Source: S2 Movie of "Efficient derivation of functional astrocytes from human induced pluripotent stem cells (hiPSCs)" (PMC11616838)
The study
The authors differentiate neural progenitor cells, derived from induced pluripotent stem cells of healthy female donors, into astrocytes in a 42-day culture protocol (21 days in induction medium with 2% serum, then 21 days in serum-free medium with CNTF), and characterise the cells by markers, gene expression, cytokine secretion and calcium imaging.

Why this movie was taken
It is part of the functional characterisation of the cells. It shows a living culture of line BIOT.021 at the astroglial progenitor stage (Day 21), with no stimulus described. Cells are loaded with Fluo-4 Direct, a calcium indicator dye (green, brighter when intracellular calcium rises), in the presence of probenecid, which limits loss of dye from the cells. Single field, 20x objective, automated fluorescence imaging system; one image per second for 5 min (301 frames). No clock or scale bar is visible in the first and last frames.

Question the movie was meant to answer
Does intracellular calcium change over time in these unstimulated progenitor cells, and if so, in which cells, how often and with what time course?

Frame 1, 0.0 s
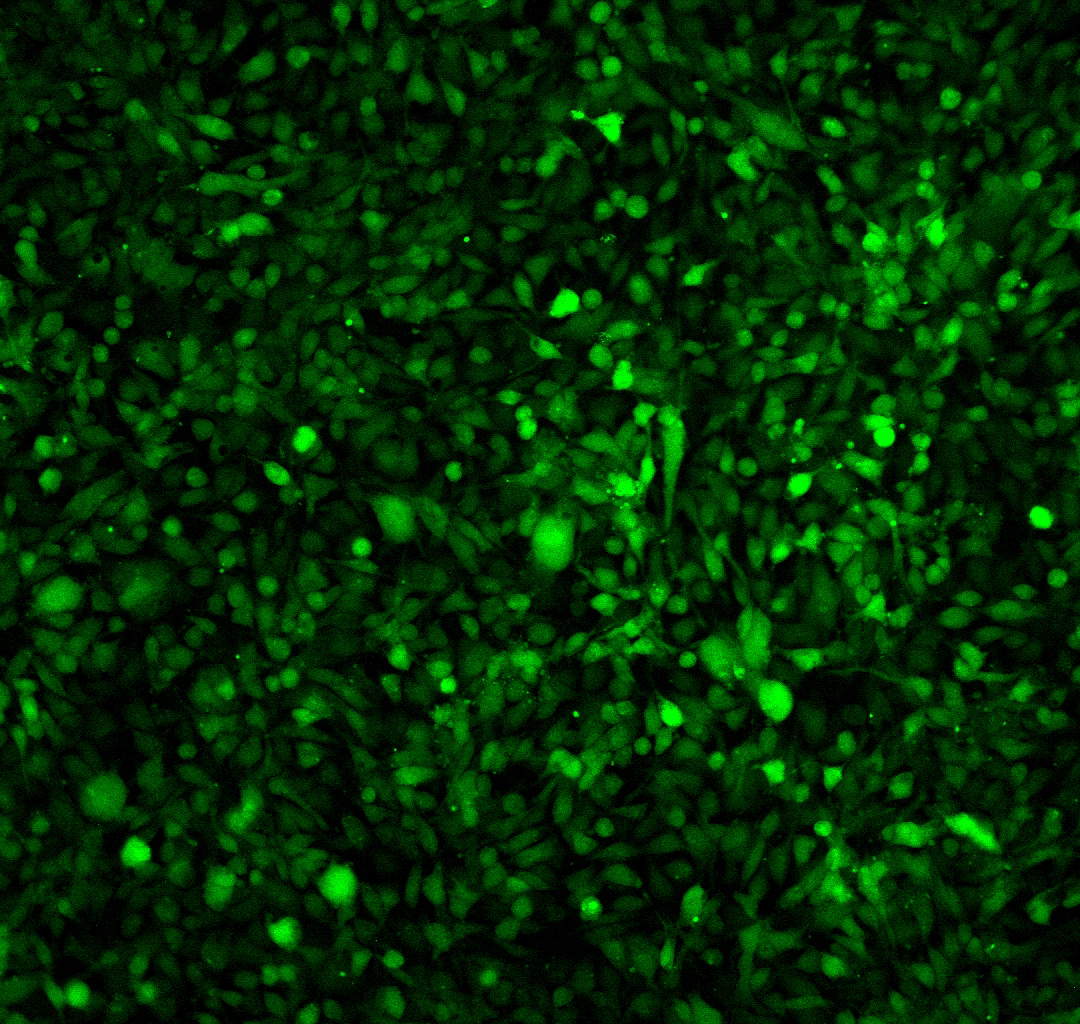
These astroglial progenitors, halfway from neural progenitor to astrocyte, form a crowded, nearly confluent layer of mixed shapes: spindle and polygonal cells, small round cells, a few much larger cells, and some with long tapering processes. That variety suggests a population not yet uniform in maturation. Cells of this lineage normally hold cytosolic calcium near 100 nM by pumping it out or into the endoplasmic reticulum. In astroglia studied elsewhere, spontaneous rises come mainly from IP3-receptor release from that store, helped by entry across the plasma membrane, and can spread to neighbours through gap junctions or released ATP. The recording asks whether these unstimulated cells already produce such transients, and whether they act singly or together.

At this moment most cells give a dim, even Fluo-4 signal through the soma, consistent with resting calcium, while a scattered minority are several times brighter. Some of these may be caught mid-transient. Others, especially the compact, rounded ones, may be thicker, hold more dye, or be stressed or dying cells that have lost calcium control. Fluo-4 is a single-wavelength dye, so one frame cannot separate these options; only a rise and fall within the same cell will show active signalling. Bright cells occur both singly and in loose clusters, which does not yet indicate coordination.

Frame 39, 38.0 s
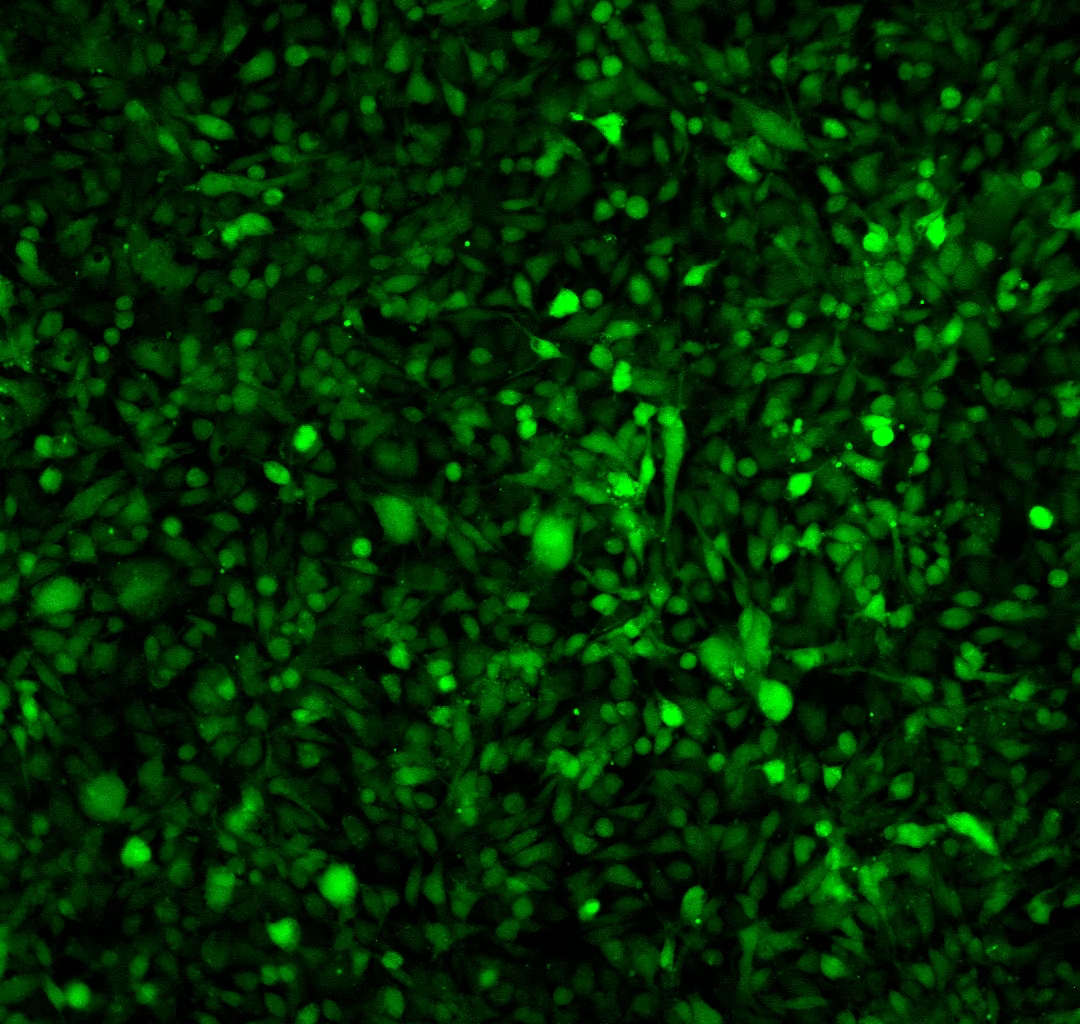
A few progenitors already raise and clear calcium without a stimulus in these first 38 s, while nearly all others hold steady. A broad, dim cell in the central cluster starts to brighten at about 3 s, reaches roughly three times its starting Fluo-4 signal at 12 s, and is back at rest by about 24 s, a transient of about 14 s at half height. The cells touching it do not follow. Several cells close to the edges rise more weakly: one peaks near 24 s and falls again, another near 33 s, and a spindle cell is still climbing at 38 s. Pumps and leaks stay in balance elsewhere, and no wave crosses the layer.

The bright minority is also informative, because the same cells stay bright: the large rounded cells, the long tapering cell and most compact cells around it keep nearly the same signal. This weakens the idea that many were caught mid-transient. More dye, greater thickness or persistently raised calcium remain possible, and single-wavelength Fluo-4 cannot rank them. A few small round bodies beside bright cells shift position, probably loosely attached cells or fragments moving rather than signalling.

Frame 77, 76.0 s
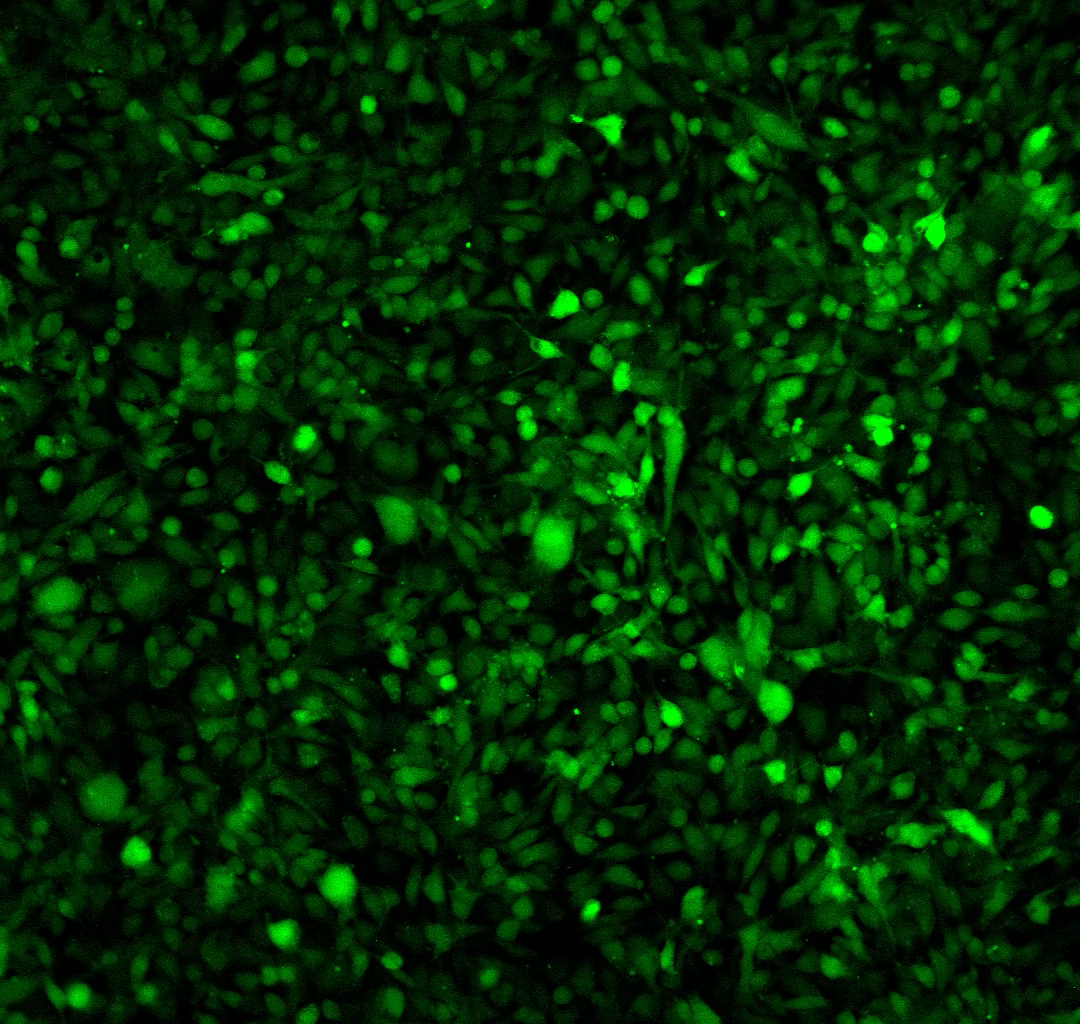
More progenitors now fire, and some complete a whole transient within the interval. A spindle cell away from the centre brightens from about 42 s and is back near rest by about 70 s. An elongated cell elsewhere is much faster: it goes from rest at about 58 s to four times its baseline at 66 s and is almost recovered by 76 s, lasting only about 12 s at half height.

Other rises are still in progress. One cell in a short column of compact cells climbs from about 60 s and peaks near 71 s. Near one edge, a spindle cell climbs gradually from about 60 s and is strongly bright by 74 s, whereas a neighbour beside the broad, dim cell stays at rest until about 68 s and then rises within some 6 s. A cell to one side of the long tapering cell brightens over about 68-76 s, and an isolated round cell rises over the same seconds.

Fast onsets would fit IP3-receptor release from the endoplasmic reticulum, where calcium promotes further release, though entry through membrane channels could also do it. The two edge cells start about 6 s apart with a quiet round cell between them, so local coupling is possible but a travelling front is not visible. The persistently bright cells barely change.

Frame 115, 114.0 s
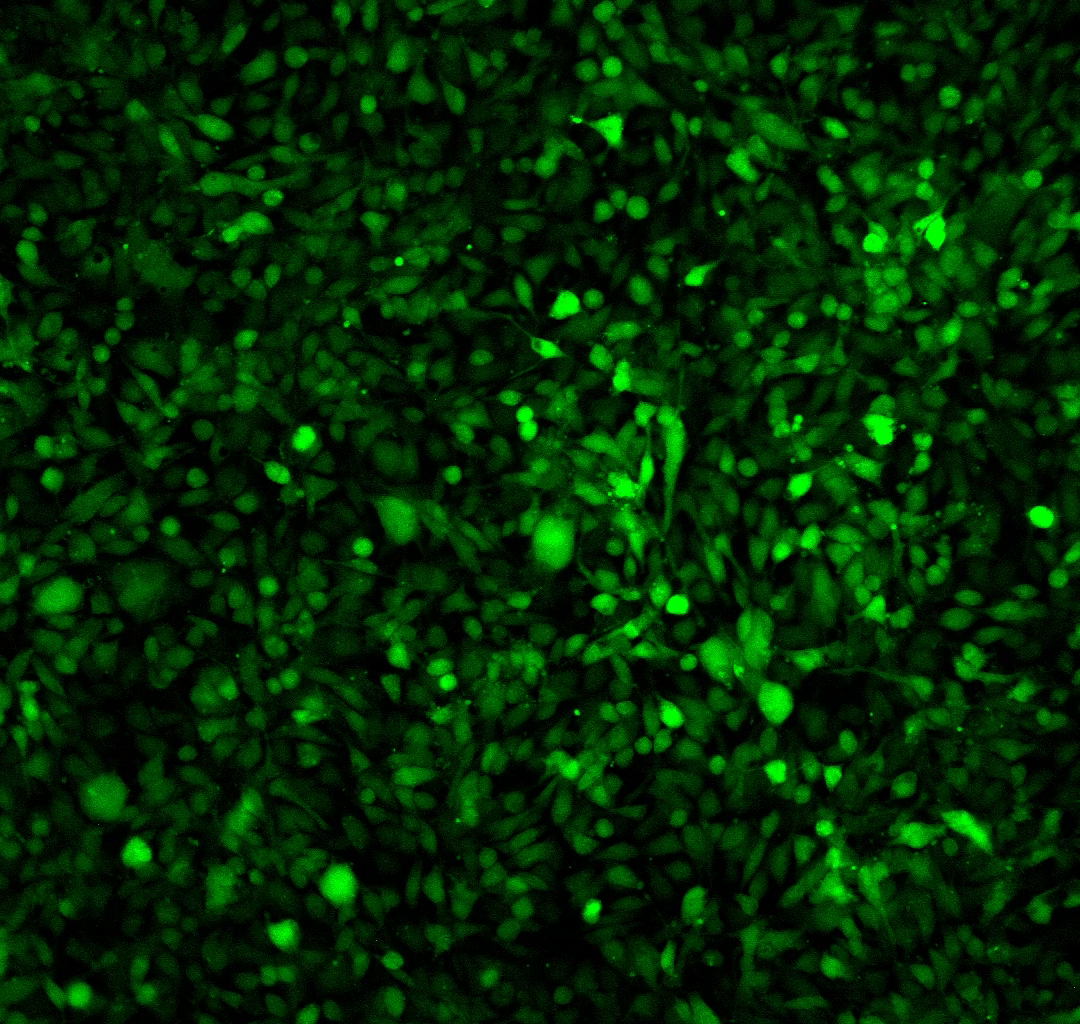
These progenitors bring the raised calcium back down, at rates that are much alike. The edge spindle cell falls steeply over about 88-100 s and is at rest by about 104 s; its neighbour beside the broad, dim cell, the column cell and the cell to one side of the long tapering cell recover over about 90-110 s. All four transients last about 24-29 s at half height. An isolated round cell that rose near 72 s keeps its calcium high longer and clears it over 106-114 s, about 38 s in all.

Recovery probably reflects closing release channels while SERCA refills the endoplasmic reticulum and plasma-membrane transporters export calcium. Refilling would also allow a second event, and one now occurs: the broad, dim cell in the central cluster, which fired at 12 s, fires again at about 95 s and recovers within some 14 s, nearly the same time course as before. That repeat points to a trigger inside the cell or one that keeps returning to it.

A compact round cell below the long tapering cell climbs over 92-100 s and stays high; a new rise or a loosely attached cell shifting into place could explain it. I see no spread into the surrounding layer.

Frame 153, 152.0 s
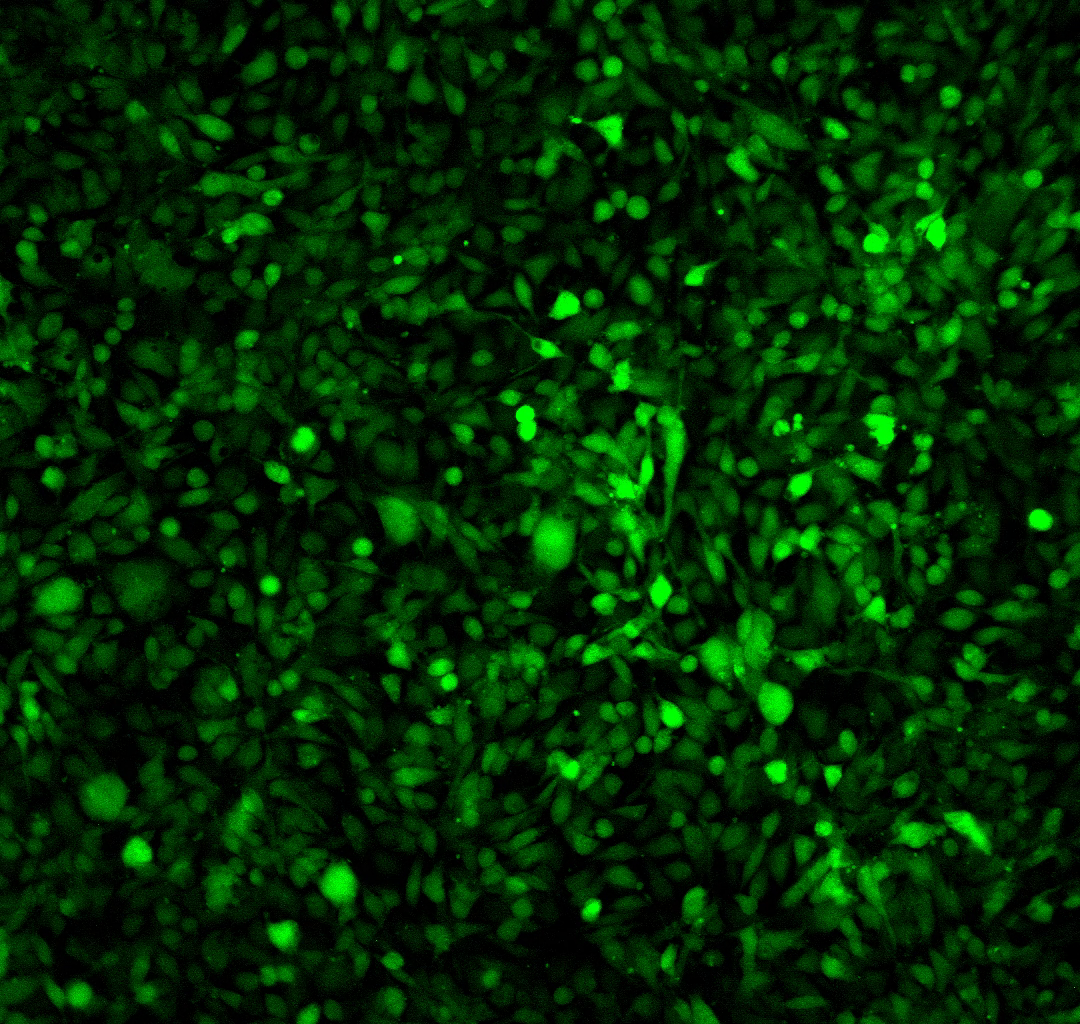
Individual progenitors now signal in turn. The compact round cell below the long tapering cell stays high to about 127 s, is clearly dimmer by 133 s and is near its resting level by 152 s. It rises and fades in place, so this was a calcium transient, about 45 s long at half height, rather than a cell shifting into position.

The spindle-shaped cell touching it takes the opposite course: it climbs gradually from about 115-120 s, passes half of its rise near 130 s and is strongly bright by 152 s, with no recovery yet. ATP or IP3 passed between them could explain this sequence, but the lag of some 35 s is long for simple relay, so independent firing is equally plausible.

A broad cell a few cell widths away peaks at about 122 s and is back near rest by about 148 s, a transient of about 20 s at half height. A spindle cell beside the central cluster, which rose weakly near 34 s, fires again at 120 s and more strongly. Most of the layer remains at rest, so activity is still sparse and local, with durations varying between cells.

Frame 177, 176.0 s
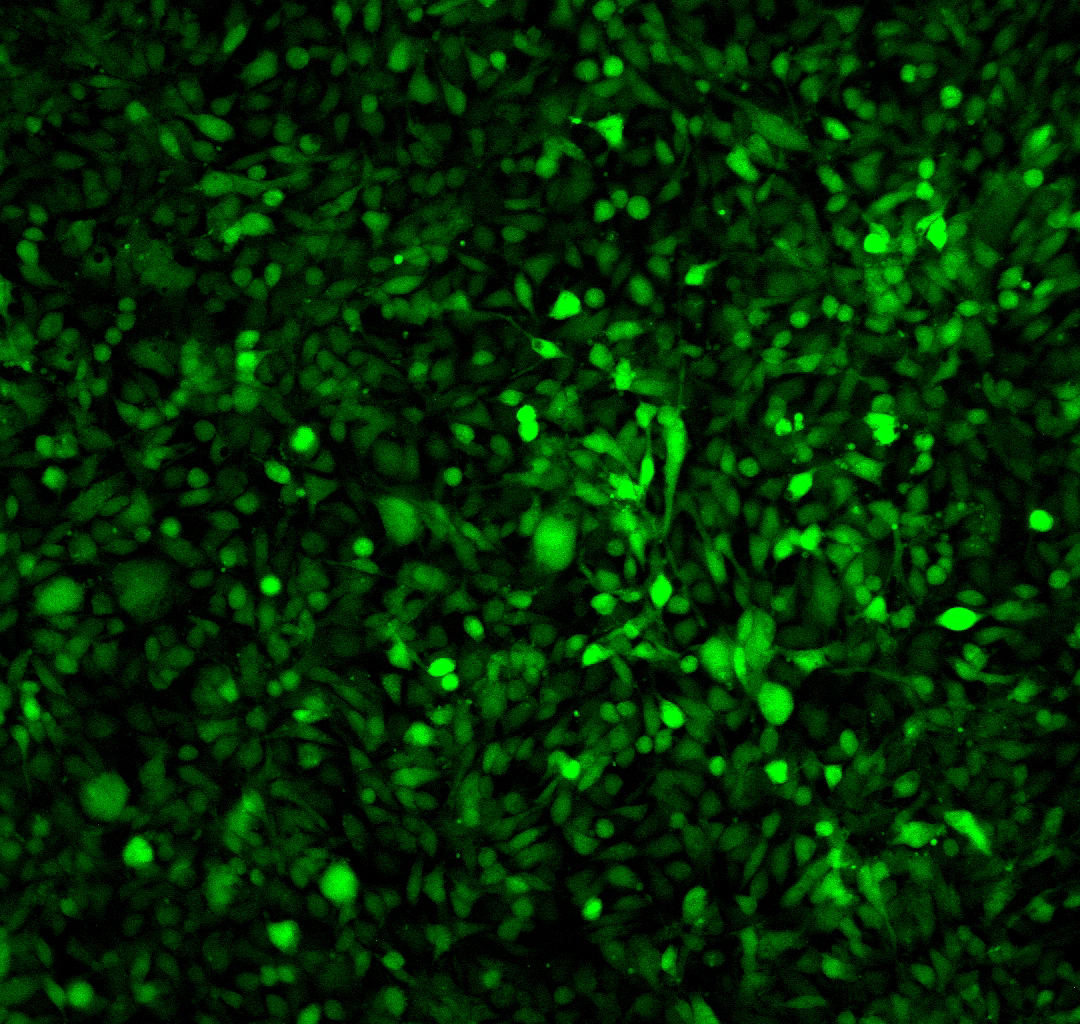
More progenitors fire, and several are doing so for a second time. The edge spindle cell that peaked near 77 s rises again over 160-166 s, about 90 s after its first transient, and is falling by 176 s. The same member of the column of compact cells that peaked at 71 s rises again over 170-176 s, with a smaller rise in the cell just below it. Repeated firing in the same cells would fit endoplasmic-reticulum stores that release, refill and release again, though recurrent calcium entry could look the same.

A different spindle cell, near the edge, ramps up slightly from about 164 s and then shoots to the display ceiling by 170 s, so its peak calcium cannot be compared with other cells. Its immediate neighbours do not follow, so a strong rise in one cell need not recruit those around it. Most of this rise takes about 5 s, whereas an oval cell touching a persistently bright round cell climbs more slowly, over roughly 156-170 s.

Isolated firing and small local groups therefore coexist, with no field-wide wave.

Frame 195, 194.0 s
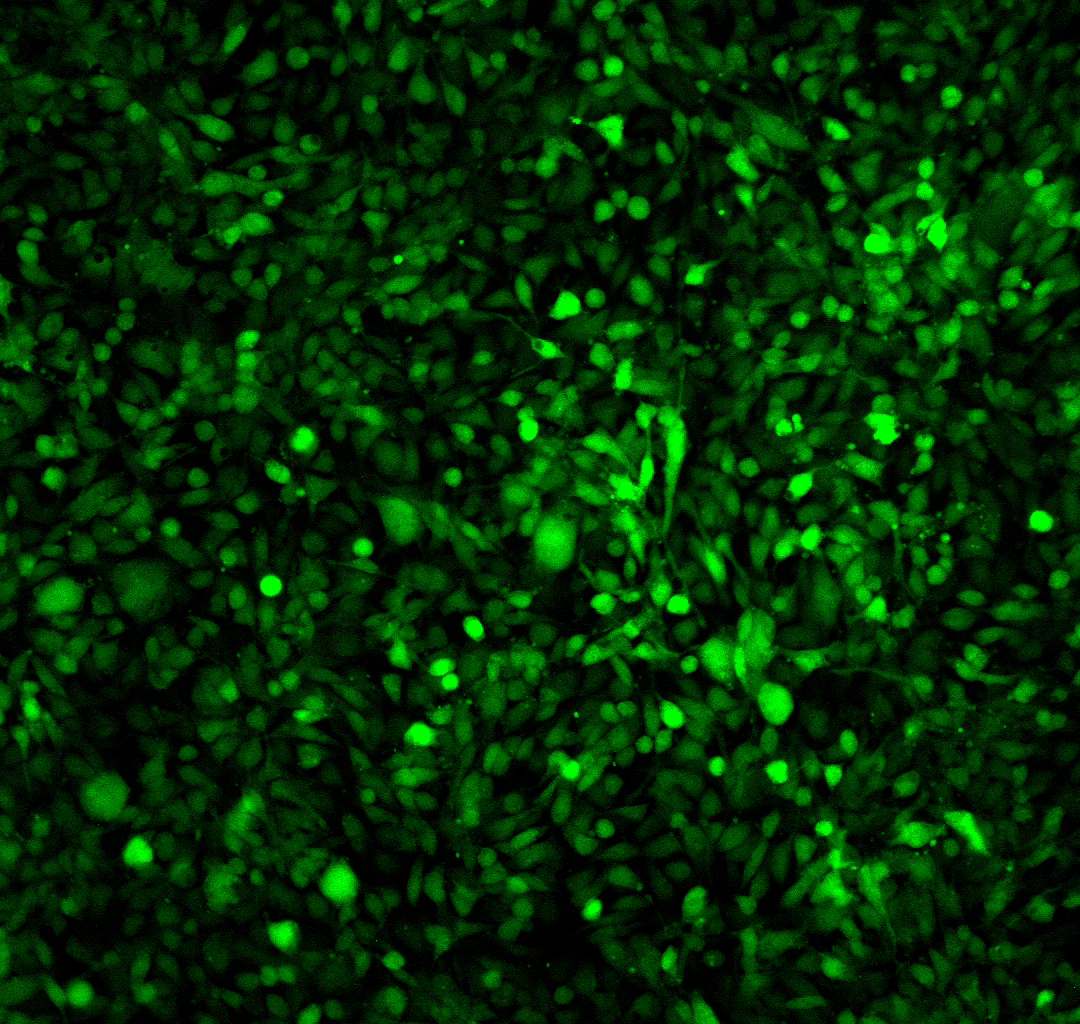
Progenitors that fired earlier are now recovering while others start, and most of the clearest new rises come from cells that have fired before. The very bright spindle cell near the edge stays high to about 185 s, falls steeply over 186-190 s and is near rest by about 192 s. Its transient lasted about 20 s, with a recovery nearly as abrupt as its onset, probably because release or entry stopped while SERCA and plasma-membrane export cleared the calcium. The oval cell touching the bright round cell dims more gradually.

Below the long tapering cell, the same touching pair seen at 152 s now changes places again: the spindle-shaped member fades over about 180-190 s, and the compact round one, which fired near 105 s, rises again from about 185 s and is high at 194 s. The two have thus alternated. A local ATP or IP3 link could do this, but so could two independent slow oscillators, and it is one pair rather than two examples.

The cell beside the broad, dim cell fires for a second time at 184-188 s, about 110 s after its first, and the broad cell of the central cluster fires for a third time at about 194-196 s. No wave crosses the layer.

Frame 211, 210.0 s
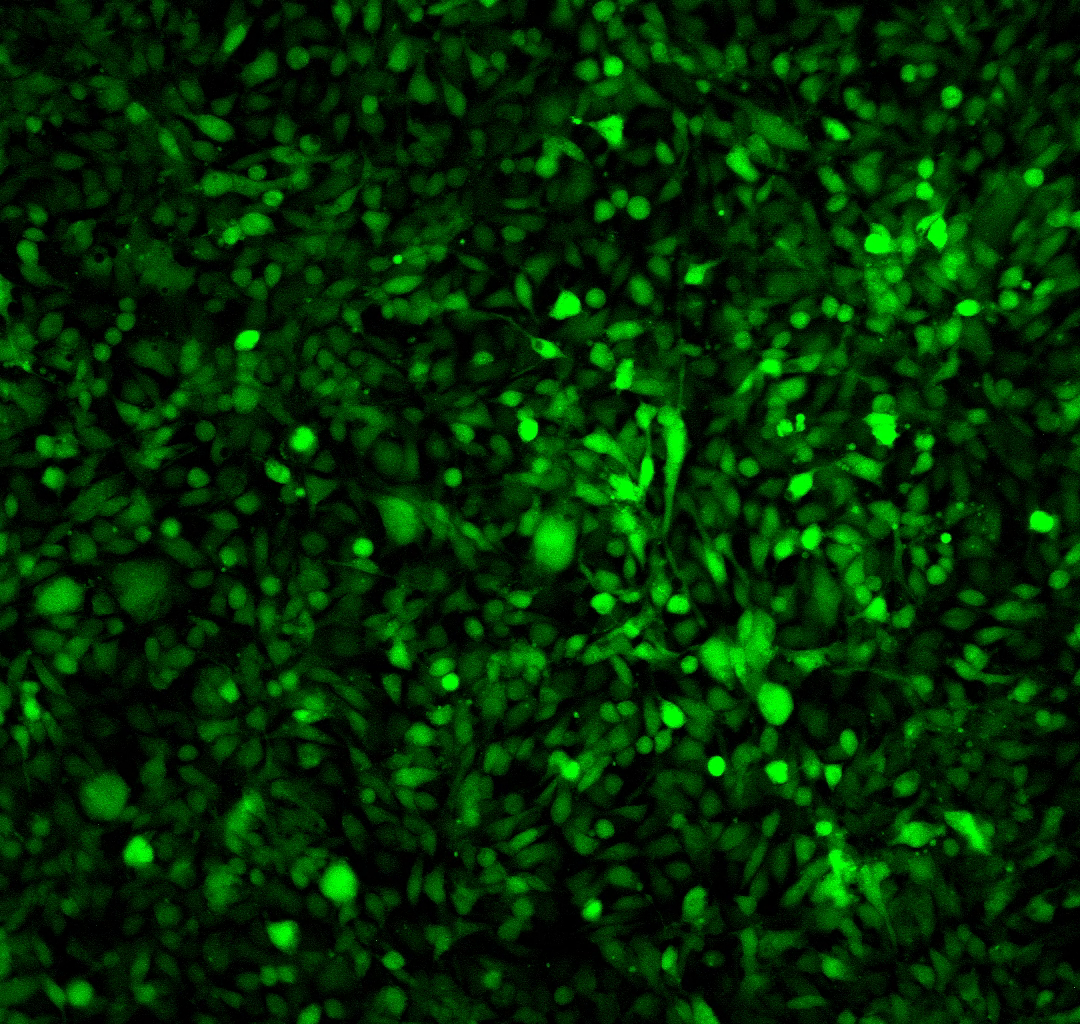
Recovery and new firing run side by side, and several progenitors restore low calcium at different speeds. An isolated round cell stays very bright until about 203 s, then drops to near its neighbours' level by 210 s. Two compact cells toward the centre begin to fall in the same seconds, one a few seconds after the other. The oval cell nears rest by about 207-210 s, a transient of some 40 s, while the round cell touching it stays bright, so contact does not equalise calcium between these two. Slower recovery could reflect continued IP3 production or calcium entry, or weaker pumping. The broad cell of the central cluster is quicker, back near rest within about 15 s of peaking.

The clearest local group so far appears beyond the long tapering cell: three close or adjoining cells, one compact, one elongated and one broader, rise strongly within about 3 s of each other near 200 s. The broader one fired alone among them near 80 s. Near-simultaneous onset is what gap junctions or a shared puff of ATP could produce, but no leader is resolved and the rise stays within the group. Elsewhere, a small cell brightens by about 202 s and another, in the column of compact cells, rises over 206-212 s, again without spread. Mostly independent triggers with occasional local coupling remain the simpler reading.

